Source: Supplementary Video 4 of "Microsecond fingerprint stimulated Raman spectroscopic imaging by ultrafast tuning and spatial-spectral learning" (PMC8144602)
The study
The authors build a fast label-free microscope based on stimulated Raman scattering (SRS), which records a vibrational spectrum at each pixel. A neural network trained on fixed cells reduces the noise, and each spectrum is then split computationally into contributions from protein, fatty acid and cholesterol.

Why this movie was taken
It is one of a set of chemical maps testing the method on living Mia PaCa-2 human pancreatic cancer cells. No dye or fluorescent protein is used. This single panel is the fatty acid map: orange-red on black, presumably brighter where more signal is assigned to unsaturated fatty acid (acyl C=C bond, about 1650 cm-1, triglyceride as reference). No drug treatment is mentioned for this movie. Each frame comes from one spectral stack taken in 1.8 s; the printed clock runs from 0.0 to 171.0 s over 96 frames. No scale bar is visible; the paper gives a field of 200 × 200 µm for such stacks but also a 200 nm pixel size, so the scale is uncertain.

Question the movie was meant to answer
Where is fatty acid signal found in living cells, and does its distribution change over about three minutes?

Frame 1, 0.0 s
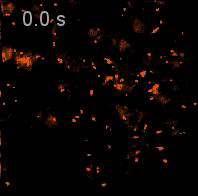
These are living Mia PaCa-2 pancreatic cancer cells, and the brightest spots in the map are most likely their lipid droplets, the organelles that store fatty acids as neutral fat. In mammalian cells generally, droplets bud from the endoplasmic reticulum as a triglyceride and cholesteryl ester core wrapped in a phospholipid monolayer. Lipases or lysosomes later release the fatty acids for membranes, fuel or signalling. The contrast comes from acyl C=C bonds, so packed droplet cores should far outshine thin membranes. The sterol C=C and protein amide I bands overlap it, so some cholesterol or protein could leak into this channel.

At the start, fatty acid is concentrated in dozens of separate puncta, while a few compact clusters hold several bright grains side by side, as expected if droplets gather locally. Fainter, broader patches lie over rounded, protein-rich cell bodies in the companion protein map. They could be membrane-rich cytoplasm, blurred droplets or protein signal imperfectly separated from fat. The large dark expanse at the lower left is cell-free in that map; many other dark areas are lipid-poor cell bodies. A few bright puncta lie in gaps between cells or just outside them.

One frame cannot show movement. Three minutes is short for much net fat synthesis or breakdown, but long enough for droplets to jiggle, ride microtubule motors, or meet and separate. The test is whether clusters hold together while single puncta move.

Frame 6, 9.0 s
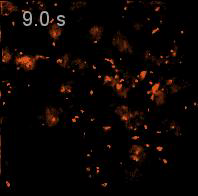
Over these nine seconds the droplet population mostly holds its ground. The main clusters persist, and so do many lone puncta, including the obliquely elongated one and the stacked pair, so clustering is not needed for staying put. Droplets probably jiggle within a crowded cytoplasm, held by cytoskeleton or organelle contacts, with few taking long directed runs.

The clusters do rearrange locally. In the brightest cluster on the right, small grains below the main body come to look continuous with it, forming a short tail. Nearby, a clump and its neighbours become a curved row of puncta, which could be droplets spaced along a shared microtubule or membrane, though no track is visible. Contact here does not establish fusion.

The faint patches change most. One grows around a pair of puncta in the lower right, another brightens near the upper left, and a third almost fades. The lower-right patch more than doubles, yet the total 1650 cm-1 signal from that cell rises only about 4%. This favours a changing split between overlapping fat and protein signals over much fat arriving or being made, although a small real shift could lie beneath it.

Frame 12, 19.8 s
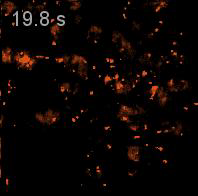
The droplet population still stays largely in place, but several apparent connections come apart, so these look like loose gatherings of separate droplets more than fused bodies. The tail of the bright right-hand cluster breaks up, leaving a grain apart from the main body by about 14 s. The curved row nearby splits into smaller groups, which weakens the idea of a lasting shared track. The obliquely elongated body I called a lone punctum keeps its form until about 18 s, then gives way to a short string of puncta, so it was probably several aligned droplets.

In the lower right, the pair of puncta fades into its surrounding haze, while a faint patch just below sharpens into a small spot. The companion image of total 1650 cm-1 signal shows both changes, so small droplets probably did move through focus here. The bright oblong body left of the main cluster shrinks over several seconds without a matching fall in total signal, so its shrinkage is probably a change in how the signal is assigned, not lipolysis.

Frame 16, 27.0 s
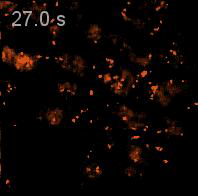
The droplets keep their overall layout while the softer signal around them keeps changing without a matching change in the cells. The large gathering near the upper left fills in over several seconds until its grains merge into a broad, nearly even signal, and its neighbour at the field edge spreads to meet it. Meanwhile, the faint elongated patch in the upper middle nearly disappears, and the lower-left patch loses one side. At the gathering and the upper-middle patch, total 1650 cm-1 signal stays nearly level, so these changes mainly reflect an unstable split between fat and overlapping protein signal, not net fat storage or much material crossing focus.

Beside the large gathering, the thin line keeps its place until about 25 s, then resolves into two puncta. The short bright body beyond it has already become two small grains, leaving a row of four. Small droplets are probably aligned along one structure, perhaps a microtubule or thin cell margin; no droplet clearly travels along it. The nearby isolated pair below hardly moves, again consistent with tethering or a stiff cytoplasm.

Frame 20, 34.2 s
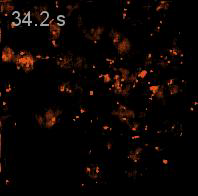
The compact droplet clusters hold their places while the soft fatty acid patches swing over cells that otherwise look steady. The clearest gain is in the upper middle, where two neighbouring faint patches strengthen over about seven seconds, the larger becoming a broad, soft-edged body. The larger patch rises about fivefold while total 1650 cm-1 signal there does not increase. A droplet group rising into focus should have brightened both, so a shift in how overlapping fat and protein signals are divided is likelier. Over the same interval, haze fades beside the bright right-hand cluster and in the lower-right patch, which leaves only small grains, so the cells show no uniform rise or loss.

The lower-left patch instead spreads sideways as its brightest part shifts. The thin line beside the large gathering briefly looks continuous again near 29 s, then shows two main puncta, so its earlier break was not lasting separation. Closely spaced droplets blurring together would explain this without fusion and fission.

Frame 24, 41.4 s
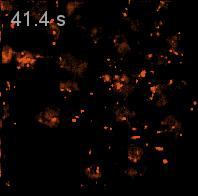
Soft fatty acid haze leaves and returns within seconds, which is hard to explain by fat breakdown and resynthesis. The lower-left patch and the faint one to the right of the large gathering both weaken by about 38 s, then recover, the latter as a broader oblique band. Total 1650 cm-1 signal changes by only a few percent at these sites, so the cell material stays put while its assignment to fat varies. Several weak patches dip together, but the loss is not uniform, since a patch above the far-right puncta brightens during the same dip.

The pair of patches in the upper middle now fades, so their earlier gain was not lasting storage. In the lower right, scattered specks give way to an arched haze, and a patch below becomes rounded and grainy.

The large gathering loses haze from its underside, exposing separate droplets that hold position. Beyond it, the outer punctum of the line disappears by 38 s while the inner one remains. Here total signal falls too, so this droplet probably left focus or moved away; fusion is not seen.

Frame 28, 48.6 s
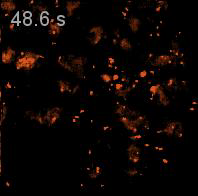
Compact droplet bodies stay put while the softer fatty acid signal around them changes shape. In the central group, bridging haze fades over about five seconds and leaves separate bodies nearly where they were. One member dwindles to a small grain without visibly joining a neighbour, so it probably left focus. Just above, scattered specks give way to a tight little cluster, probably droplets gathering or entering the plane together; the companion 1650 cm-1 image brightens there too.

The hazy patch below the central group behaves differently: from about 45 s it extends obliquely down and to the right in successive steps. It extends over an elongated cell that is already present in the protein map, and total signal there rises only about 4% while the fatty acid value multiplies. This resembles cytoplasmic flow, but is more likely changing separation of fat from protein across a stationary cell. Beside the bright right-hand cluster, the haze draws out into an oblique band reaching it. Some haze ends along straight edges, probably from block-wise processing, so these outlines are not cell borders.

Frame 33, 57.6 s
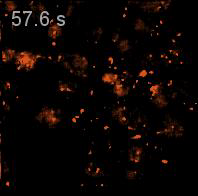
The central droplet group looks bridged again by soft fatty acid signal, but its droplets remain separate beneath it. The left body broadens from about 52 s until it touches its neighbour, and haze then fills in around the body below. By the end all three look joined, yet the neighbour persists as a distinct shoulder and no single rounded droplet replaces them. The companion 1650 cm-1 image keeps several separate spots, and total signal around the broadened body does not rise. Changing separation of fat from the surrounding protein signal therefore explains the bridge better than fusion or material rising into the plane.

In the upper right, the opposite happens: a soft patch clears by about 56 s to leave separate puncta that were present within it all along.

The oblique extension below the central group did not last. Its far part fades while the near part remains, and a straight cut-off there suggests processing exaggerates the loss. The lower-left patch draws its two lobes into one compact mass, again over a cell whose total signal hardly changes.

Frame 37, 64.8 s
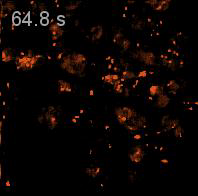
Soft fatty acid signal fills in over several cell bodies while dense gatherings resolve into grains. Beside the large gathering, the patchy oblique band fills into a broad, rounded body by 63 s. In the protein map this is a whole cell body that was there throughout, and its total 1650 cm-1 signal stays level as the fatty acid value more than doubles. Below the central group, the oblique extension returns along nearly its earlier course, as expected if its outline follows a stationary cell. The lower-left patch fades to little more than one punctum, also without a fall in total signal, so lipid signal does not rise everywhere.

The central group's bridged bodies break into small grains by 64.8 s, and the body above becomes a curved row of puncta from about 59 s. This further weakens fusion: the smooth bodies were probably clustered droplets joined by haze. The large gathering also turns grainier, while the bright right-hand cluster becomes compact and smooth, pointing to local rearrangement of its droplets.

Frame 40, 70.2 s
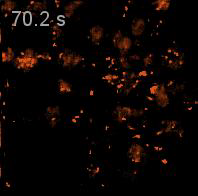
Soft fatty acid signal trades places between cell bodies again while most compact droplets stay where they were. The rounded body beside the large gathering loses its lower half by about 68 s, as three patches in the upper middle strengthen. One of these, a faint ring at first, fills its dark centre by 70.2 s. The protein map shows solid cell bodies at these sites, and total 1650 cm-1 signal changes by only a few percent, so the ring need not be a lipid rim around a hollow compartment. A patch to their lower right shrinks to a small remnant over the same seconds, so the changes differ from cell to cell and are not one uniform focus drift.

In the central group, the lower body separates into small puncta while the upper one narrows but persists, again suggesting loosely gathered droplets. The oblique extension below fades a second time. Beside the large gathering, the line of puncta reappears along its old course, so that alignment probably lasted while out of view.

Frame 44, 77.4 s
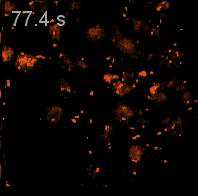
The central droplet group gathers again while fatty acid haze drains from its left. The lower body, just separated into puncta, rejoins into a broad grainy clump from about 72 s, and the upper one contracts from a ragged streak into a compact body with a small neighbour. Their grains stay distinguishable, and the companion 1650 cm-1 image shows the lower droplets as a row of separate spots at the same time, so the clump is not a fused droplet.

Beside the large gathering, the rounded body almost vanishes within two to four seconds, leaving small remnants, yet the puncta at its ends persist. Total signal from this cell body does not fall, so stable droplets are losing a surrounding haze that is probably protein signal counted as fat. The patch below it likewise thins to a few grains.

The filled ring in the upper middle is gone by about 73.8 s, then partly returns, another reversal that an unstable separation of weak signals would produce. The lower-left patch meanwhile broadens, then shows a dim centre, which by the same reasoning need not be a lipid-poor interior.

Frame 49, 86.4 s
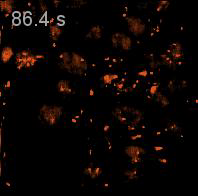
Soft fatty acid signal returns to cell bodies it recently left, while the small droplets marking those places barely move. The rounded body beside the large gathering reappears as faint speckle from about 81 s and fills in by 86.4 s, spanning the same two end puncta. The cell body itself never left: its total 1650 cm-1 signal stays within about 4%, so the repeat is neither lipid destroyed and remade nor, mostly, a structure crossing focus.

Below the central group, the lipid patch widens from about 82.8 s and then thins into an incomplete ring with a dim middle. Droplets or membrane around a lipid-poor compartment could look like this, but the protein map shows no hollow there, so unstable separation of weak signal is likelier.

In the central group, the lower clump disperses into separate puncta again, while the upper body and its small neighbour become bridged; their two-lobed outline does not establish fusion. Near the bottom, a lone punctum gains a hazy patch with a second bright spot, possibly another droplet entering the plane.

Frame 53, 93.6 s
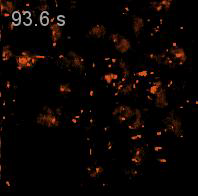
Soft fatty acid signal again drains from some cell bodies and fills others, so the cells show no common rise or loss of fatty acid. The rounded body beside the large gathering fades sharply by 88.2 s and is faint speckle at the end, yet its end puncta stay put. Its fatty acid value falls by about two-thirds while total 1650 cm-1 signal drops only about 5%, so little of the lost haze can be material leaving the plane. In the lower right, haze likewise thins to grains, while a patch farther right spreads.

The ring below the central group separates into a left patch and a right arc, both dimming around 90 s before strengthening again. Both lie within one elongated cell body in the protein map.

At the far upper right, scattered puncta give way to a compact bright body from about 90 s, with some grains still distinct around it. The companion 1650 cm-1 image keeps the grains separate and total signal does not rise, so haze around neighbouring droplets, not fusion or a new arrival, probably makes the body. Beside the large gathering, the aligned droplets look like a continuous line again, probably through blurring.

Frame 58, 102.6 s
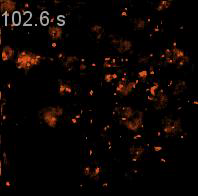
The droplet clusters change shape in place while the softer fatty acid signal around them refills in some sites and thins in others. In the central group, haze closes around the lower puncta from about 97 s until they form one broad grainy body, the same reversible bridging seen before; the companion 1650 cm-1 image still shows separate droplets. Below it, the left patch and right arc dim, then strengthen from 99 s and join into one sloping body. Both belong to one cell whose total signal hardly changes, so their joining and parting reflect how that signal is divided, not two moving lipid regions.

The bright right-hand cluster narrows into a curved body as its neighbouring haze thins. A slight fall in its total signal suggests that some droplets moved or partly left the plane. On the far right, another compact body loosens into grains by 99 s, again arguing against lasting fusion.

Beside the large gathering, the aligned droplets shorten, briefly lengthen, then lose their line as the gathering broadens toward them. They may have been drawn in, but loss of focus is equally possible.

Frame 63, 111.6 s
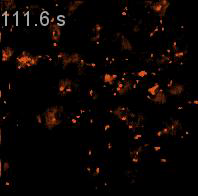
Fatty acid haze separates again from the droplets it had bridged, while other compact clusters consolidate in place. In the central group, the lower grainy body loses its haze by about 110 s, leaving separate puncta; the upper one instead fills out from 106 s, its small neighbour still distinguishable for most of that time. Total 1650 cm-1 signal does not rise with the upper body, so its filling is mostly haze assigned to fat, not added droplets. The bright right-hand cluster thins at 106 s, then broadens as its total signal recovers, so its earlier narrowing was not lasting loss and probably was droplet movement.

Below the central group, the sloping body breaks up from 106 s into a left patch and fading right speckle, so its joining was temporary.

Beside the large gathering, the rounded body refills by 106 s over its old site, while total signal from the cell there barely changes, another reversal too quick to suggest fat turnover. The aligned droplets reappear as separate puncta, making it less likely that the gathering had absorbed them.

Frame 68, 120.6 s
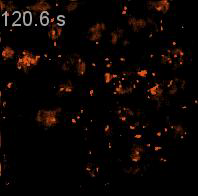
Soft fatty acid signal keeps shifting between cell bodies while the droplets near it hold position. In the upper middle, one patch strengthens steadily from about 113 s and another broadens from 117 s, while the oblique patch between them and the central group fades to a trace. Beside the large gathering, the rounded body loses its left part as an oblique band on its right persists, but its end puncta stay. Total 1650 cm-1 signal at these sites stays within a few percent, so the exchange is mostly between the fat and protein shares of the signal, not fat synthesis, breakdown or wholesale movement through focus.

The bright right-hand cluster keeps its neighbouring haze until 118.8 s, then the haze falls by more than half within one frame and the cluster looks grainier, again suggesting grouped droplets. Total signal beside it does not drop, so nothing large left that place.

In the central group, the upper body narrows gradually after a small body appears just above it at about 115 s. A droplet could have split off, but no connection is seen, so entry into focus is likelier. On the far right, the short bright body gives way to scattered puncta by 115 s and does not re-form.

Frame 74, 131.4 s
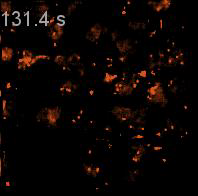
The large gathering near the upper left becomes linked to its aligned droplets by a lipid-rich arm, built in steps. Its edge reaches toward the nearest puncta by about 124 s, the gap closes by 126 s, and a smooth curved arm remains through 131.4 s, thinner and straighter at the end. Unlike the soft patches, the arm also brightens in total 1650 cm-1 signal, by about a fifth at its outer end by about 126 s, so lipid really enters this part of the plane. The arm ends close to where those puncta already lay. Droplets could be tilting or rising into focus along a shared structure, perhaps a thin cell margin, or moving along it; one plane cannot tell these apart. Fusion is not resolved.

Beyond it, the oblique band shrinks from 126 s, leaving two small, ring-like patches, while haze returns beside the bright right-hand cluster, mostly after 128 s. Total signal there changes little, so this haze is not good evidence of moving lipid.

In the central group, the upper body broadens until it bridges to its small neighbour, and haze again fills between the lower puncta. Below, another patch refills as a soft body, repeating its earlier reversible cycle.

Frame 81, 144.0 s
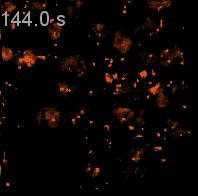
Grouped droplets separate again as the fatty acid haze around them clears, so their recent joining was probably haze or contact and not fusion. In the central group, the upper body stays broad until about 137 s, then narrows and parts from its small neighbour by 144 s. Haze among the lower puncta thins over the same interval, leaving the grains near their old positions.

Beside the bright right-hand cluster, haze nearly disappears at 135 s, returns as an oblique band, and ends as a rounded patch joined to the cluster only faintly. The protein map shows a persistent rounded cell body at this place, so the haze follows that body and need not be part of the droplet cluster. In the upper middle, one patch dips at about 137 s, then becomes a compact body while its neighbour shrinks. It more than triples while its total 1650 cm-1 signal stays level, so changing signal separation is likelier than focus shift or fat turnover.

The large gathering's arm shortens into a straight rod along its old course. Total signal at its outer end falls as well, consistent with droplets leaving focus or moving inward along a persistent alignment.

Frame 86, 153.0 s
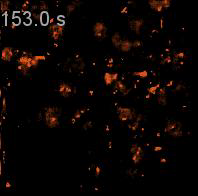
A compact lipid body between the central group and the bright right-hand cluster draws out into a taper toward the central group. A faint extension appears on that side at 149.4 s, then brightens and lengthens through 153.0 s while the opposite end stays put. The companion 1650 cm-1 image shows the same taper, so lipid probably does enter here, in or beside a protein-poor gap between cells. Droplets aligned along a structure that tilts into focus could produce this, as could droplets moving along it; the body is not seen to travel as a whole, and the straight edges may partly be processing.

In the central group, the upper body rejoins its small neighbour by about 147 s and stays joined, so their separation was as temporary as their contact. The puncta just above fill into one body by 151.2 s, then break into grains, again arguing for loose clustering over fusion.

The bright right-hand cluster loses most of its neighbouring haze by 149.4 s, and a large upper-middle patch thins into two lobes while patches on either side of it strengthen. Total signal under these soft patches stays nearly level, so they say little about fat turnover or depth.

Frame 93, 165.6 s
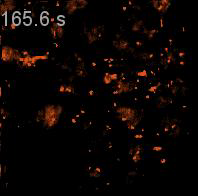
The lower-left fatty acid patch refills progressively: after shrinking to little more than its lower spot at 156.6 s, it builds upward from that spot into a broad, grainy body by 165.6 s. This is among the steadiest gains so far, roughly a doubling, but it returns to a site occupied before and total 1650 cm-1 signal from the cell does not rise at all. A changing split between fat and protein signal therefore remains likelier than fat synthesis or droplets rising into focus.

The large gathering loses haze from its underside while its arm lengthens from 158.4 s, reaching the outer punctum by about 162 s. That punctum was already in place. The arm is also bright in total signal, so droplets along this persistent alignment probably came into focus or moved along it.

The tapered body near the central group becomes compact again by 165.6 s in this map. Its extension does not fade as clearly in total signal, so its loss is uncertain and gives no support for lasting directed transport. The haze around the small group above the lower-left patch clears, leaving its bright grains nearly where they were, again showing that droplets and haze vary separately.

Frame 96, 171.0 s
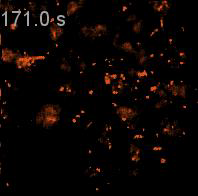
The large gathering regains fatty acid haze on its underside, first at its left end by 169.2 s and then along its lower edge by 171.0 s. Its arm meanwhile draws back slightly from the outer punctum, which stays put, so arm and droplet probably share an alignment without having fused.

The central group changes the opposite way: haze among its lower puncta clears between 167.4 and 169.2 s, leaving separate grains, and its upper body turns grainy too. The oblique patch below loses its far end again, while a soft patch on the far right broadens. The lower-left patch keeps its recent gain.

Over the three minutes, fatty acid stays concentrated in droplets and clusters that mostly hold their places, probably tethered or crowded, while softer signal comes and goes over the cell bodies around them. The soft signal changes severalfold within seconds, yet total 1650 cm-1 signal beneath it stays nearly level and the protein share tends to move the opposite way. Most of that flicker is therefore probably unstable separation of fat from protein, not fat turnover or material crossing focus. Real rearrangement is clearest among the puncta and in the arm. One plane cannot exclude small local changes beneath the flicker.

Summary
Mia PaCa-2 cells probably store most of the fatty acid seen here in lipid droplets, whose packed cores give strong acyl C=C signal. From 0.0 to 171.0 s, the cells keep it in puncta and compact clusters that largely hold position, including the large upper-left gathering, the bright right-hand cluster and an oblique row of three puncta at a cell's edge. Most puncta that can be followed throughout end within about three map pixels of where they began, roughly 3 µm if the field is 200 µm. Crowding or tethering probably restrains them.

Softer patches come and go within seconds over rounded, protein-rich cell bodies. The one beside the large gathering is broad at 41.4 s, nearly gone by 77.4 s, back by 86.4 s and faint again by 93.6 s. Such patches change 1.7- to 6-fold between dim and bright frames, while total 1650 cm-1 signal at the same places changes by no more than about 5% and the protein share tends to fall as fat rises. Most of this flicker is therefore probably unstable separation of overlapping fat and protein bands. Puncta that appear or vanish do change total signal, by 20 to 70% in the examples checked, so droplets really rearrange.

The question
The movie answers this partly. Fatty acid signal lies reliably in scattered puncta and tight clusters, mostly within cells but with a few puncta in gaps or outside them. Its main layout lasts: the large gathering and row of three recur at 0.0, 41.4, 77.4, 120.6 and 171.0 s. Small droplets shift, appear and disappear within seconds. The reversals of the soft patches at 77.4, 86.4 and 93.6 s are not good evidence of fat moving, and the larger lower-left patch at the end is not matched by total signal, so it does not show net storage. A small local gain or loss is not excluded. The companion protein map gives cell outlines, but one plane cannot separate transport from focus changes for the droplets that do change.

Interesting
Soft patches return to the same cell bodies around steady puncta, as beside the large gathering and at the lower left. I am fairly sure they mostly reflect signal separation; some real membrane lipid could lie beneath. Noise shared between successive frames could make such flicker last several seconds. Fixed cells imaged repeatedly, with unmixing tested on protein-only samples, would show how much remains.

The large gathering's aligned puncta form a smooth arm (131.4 and 171.0 s), and total signal along it rises by nearly half between 111.6 and 169.2 s. This is one of the clearest sustained local changes. Droplets may have moved along microtubules or a thin cell margin, or that margin may have tilted into focus; confidence is high for the change, low for its cause. Fast z-stacks with tubulin and membrane labels, with nocodazole, would distinguish these.

Central-group droplets repeatedly appear to join and separate, but the companion 1650 cm-1 image shows separate spots during several of these bridges, so fusion is unlikely. Whether the droplets touch is unknown, because neighbours closer than the image resolution would merge. Higher-resolution three-dimensional imaging with a perilipin coat marker would show whether cores touch, and labelled fatty acids whether they exchange lipid.

